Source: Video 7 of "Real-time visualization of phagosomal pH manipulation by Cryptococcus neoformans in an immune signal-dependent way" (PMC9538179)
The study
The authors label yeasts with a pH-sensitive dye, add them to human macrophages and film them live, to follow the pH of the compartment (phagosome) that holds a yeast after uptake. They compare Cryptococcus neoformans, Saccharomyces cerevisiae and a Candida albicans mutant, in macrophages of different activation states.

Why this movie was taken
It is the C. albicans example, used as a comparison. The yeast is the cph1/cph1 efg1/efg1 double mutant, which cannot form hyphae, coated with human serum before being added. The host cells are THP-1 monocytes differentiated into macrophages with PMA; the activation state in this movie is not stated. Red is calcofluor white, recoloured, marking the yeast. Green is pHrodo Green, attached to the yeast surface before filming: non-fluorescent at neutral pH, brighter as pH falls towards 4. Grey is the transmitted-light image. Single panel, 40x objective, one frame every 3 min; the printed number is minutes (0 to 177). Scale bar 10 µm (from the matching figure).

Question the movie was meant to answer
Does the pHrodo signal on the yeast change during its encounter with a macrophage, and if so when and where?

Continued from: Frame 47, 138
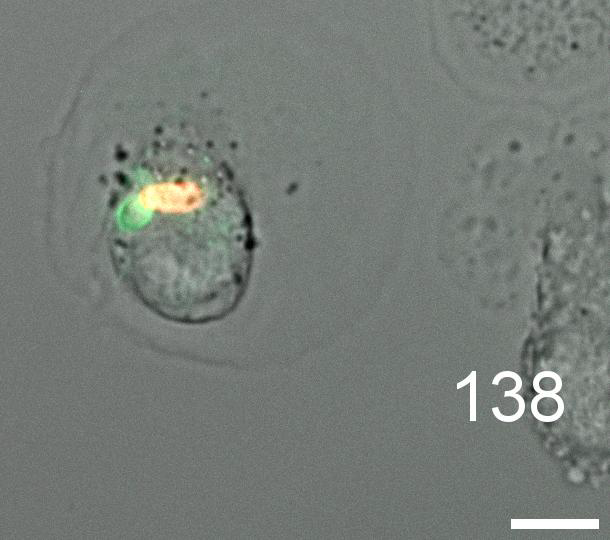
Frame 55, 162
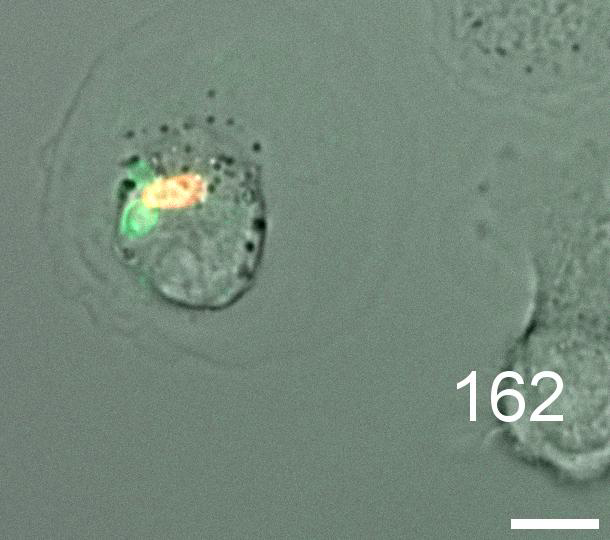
The phagosome keeps its acidic state, and a second acidic patch beside it becomes more convincing. pHrodo stays strong on mother and bud while the haze fades and then returns across the whole field. The patch beside the bud neck persists through both; it holds steady until about 153 min, brightens by roughly a third at 156 and then stays there, by now a rounded structure about 2–3 µm across without clear calcofluor. Refocusing alone is therefore less likely; shed dye collecting in an acidic vesicle, a pocket of the phagosome, or a second bud beside the first could all produce it. No separation or fusion is seen.

The yeast turns about 10° in place as the host's body rounds up, probably through cortical contraction. The mother's dark spots blur into mottling after 141 min, so my case for fixed structures weakens.

The rounded macrophage smooths its blebbed margin by 147 min, then loses most vesicles from its flat cytoplasm, probably by withdrawing it, though focus may contribute. A thin veil, perhaps a ruffle, appears at 159 min and has largely collapsed by 162.

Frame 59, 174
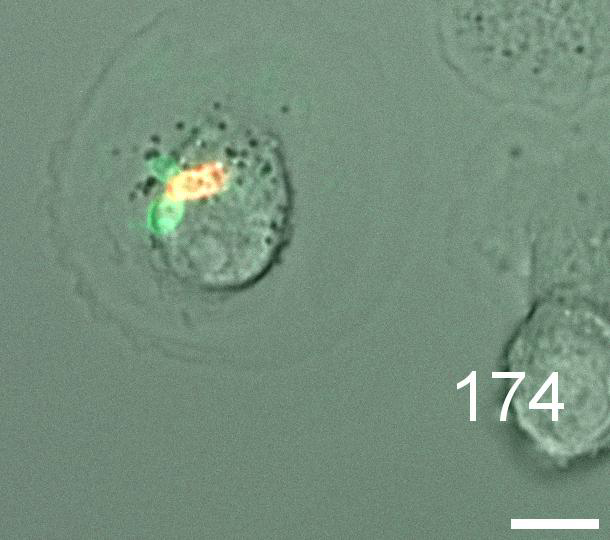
The macrophage shifts its thick body and its cargo together while the phagosome stays acidic. Yeast and cell body move steadily by about 3 µm in 12 min, away from the bud-side lamella, whose outer edge moves only about 1 µm. Cortical contraction pulling the cell centre over a spread, anchored lamella would explain this. The thick margin draws back to the bud, leaving nearby granules in thinner cytoplasm, yet pHrodo does not fall, so nothing suggests that the compartment has opened.

The extra acidic patch travels with the yeast, fixed beside the bud neck. A freely moving vesicle is therefore less likely; a phagosome pocket or tethered vesicle still fits. I now give a second bud more weight, since the first also has pHrodo with little calcofluor, but no neck or wall is resolved. The first bud shows no convincing growth.

Large granules along the far cortex disperse by 171 min. The rounded macrophage loses its veil by 165 min and rounds up, then its margin roughens again, without approaching the yeast.

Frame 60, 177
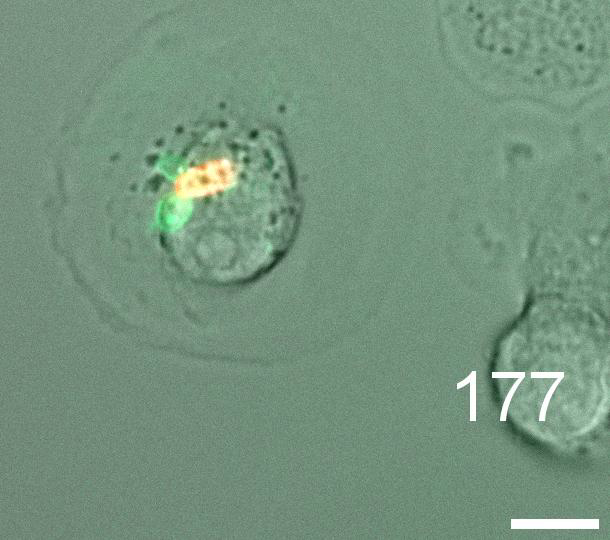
The phagosome ends the movie still acidic and still carried with its host's cell centre. Yeast and thick body shift together by another 1 µm or so in the same direction, while the lamella's outer edge largely holds but becomes smoother, consistent with cortical contraction over an anchored sheet. pHrodo persists on mother and bud, and the extra patch travels with them but looks less rounded, so a second bud remains unproven.

The rounded macrophage pushes its near margin out about 1.5 µm as a smooth bulge while its roughened lower margin evens out. Cortical pressure probably drives this; similar bulges have reversed before, so it is not evidence of a response to the yeast.

Overall, pHrodo stayed undetectable during capture and transport, became evident on mother and bud together about 12 min after apparent uptake, rose over roughly the next 20–25 min, then persisted for about 100 min with a slow decline of about a fifth. That implies a sealed compartment kept acidic, probably by V-ATPase balancing leak; bleaching or dye loss could account for the decline. Neither the actual pH nor the yeast's survival can be read here.

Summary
A macrophage captures a yeast on its thin margin, hauls it to the cell centre, encloses it and acidifies the enclosure. From 0–12 min the yeast turned without pHrodo signal. From 12–36 min it moved inward at about 0.7 µm/min, mostly bud-first, probably carried by retrograde actin flow and contraction in the host's broad lamella. Its bud grew on the way, from about 1.5 µm across at 0 to 2.8 at 33 and roughly 4–4.5 µm long by 54–60, then stalled. The yeast appeared incorporated into the thick cell body by 42 min and lay deeper by 48. pHrodo was evident on mother and bud together by 54, passed half its maximum at about 57–60 and levelled off by about 75–78. This implies a sealed phagosome, probably acidified by V-ATPase. The signal persisted to 177 min with a slow decline, as if pumping nearly balanced leak, unless the dye was near its limit. Meanwhile the host contracted, regrouped vesicles and carried the phagosome with its cell centre.

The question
Yes: this movie clearly shows a pHrodo change, though its timing relative to closure is only partly answered. The yeast has no distinct signal outside the thick cell body (0, 27 min) or just after apparent incorporation (42 min). Signal appears within the macrophage, near its centre, faintly at 51 min and clearly by 54, on mother and bud in step; the bud only looks earlier because its calcofluor is weak. It is strong on both by 69 and still present at 111 and 177. Between about 90 and 150 min it falls by about a fifth in frames with similar background; bleaching, dye loss, focus or a slight pH rise could each explain this. Field-wide haze, as at 111, is not pH. Persistence fits other work in mouse macrophages, where phagosomes holding a cph1/efg1 mutant stayed acidic for 4 h (PMC6134096). No membrane marker shows when the phagosome sealed, so the 12 min lag after apparent uptake is approximate, and brightness gives no pH value. This is one encounter.

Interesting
The bud enlarges during capture and uptake, and its growth stops at about the time acidification becomes visible. Acid or nutrient limitation could halt it, or it may simply have reached full size. Early growth is well supported, but focus and dye glow affect widths, and the bud is hard to outline at 45–51 min. A viability dye and bafilomycin, which blocks V-ATPase, would help.

The bud's calcofluor weakens as it grows, as if new, unlabelled wall were diluting the dye, yet its pHrodo comes close to the mother's. Dye may transfer within the phagosome or remain from initial labelling; bud autofluorescence is possible. The observation is firm, the cause open. Image labelled yeast alone in acidic buffer during budding, with unlabelled controls.

A brief pHrodo streak leaves the mother's flank near the bud neck at 96 min. From 135 min a lasting patch is distinct at about the same place; it brightens at 138 and again at 156, then travels with the yeast. It could be a phagosome pocket, tethered vesicle or second bud; its fixed place beside the neck and weak calcofluor, like the first bud's, make budding plausible. Confidence is low. LAMP1 and a fungal membrane or nuclear marker in 3D would distinguish these.

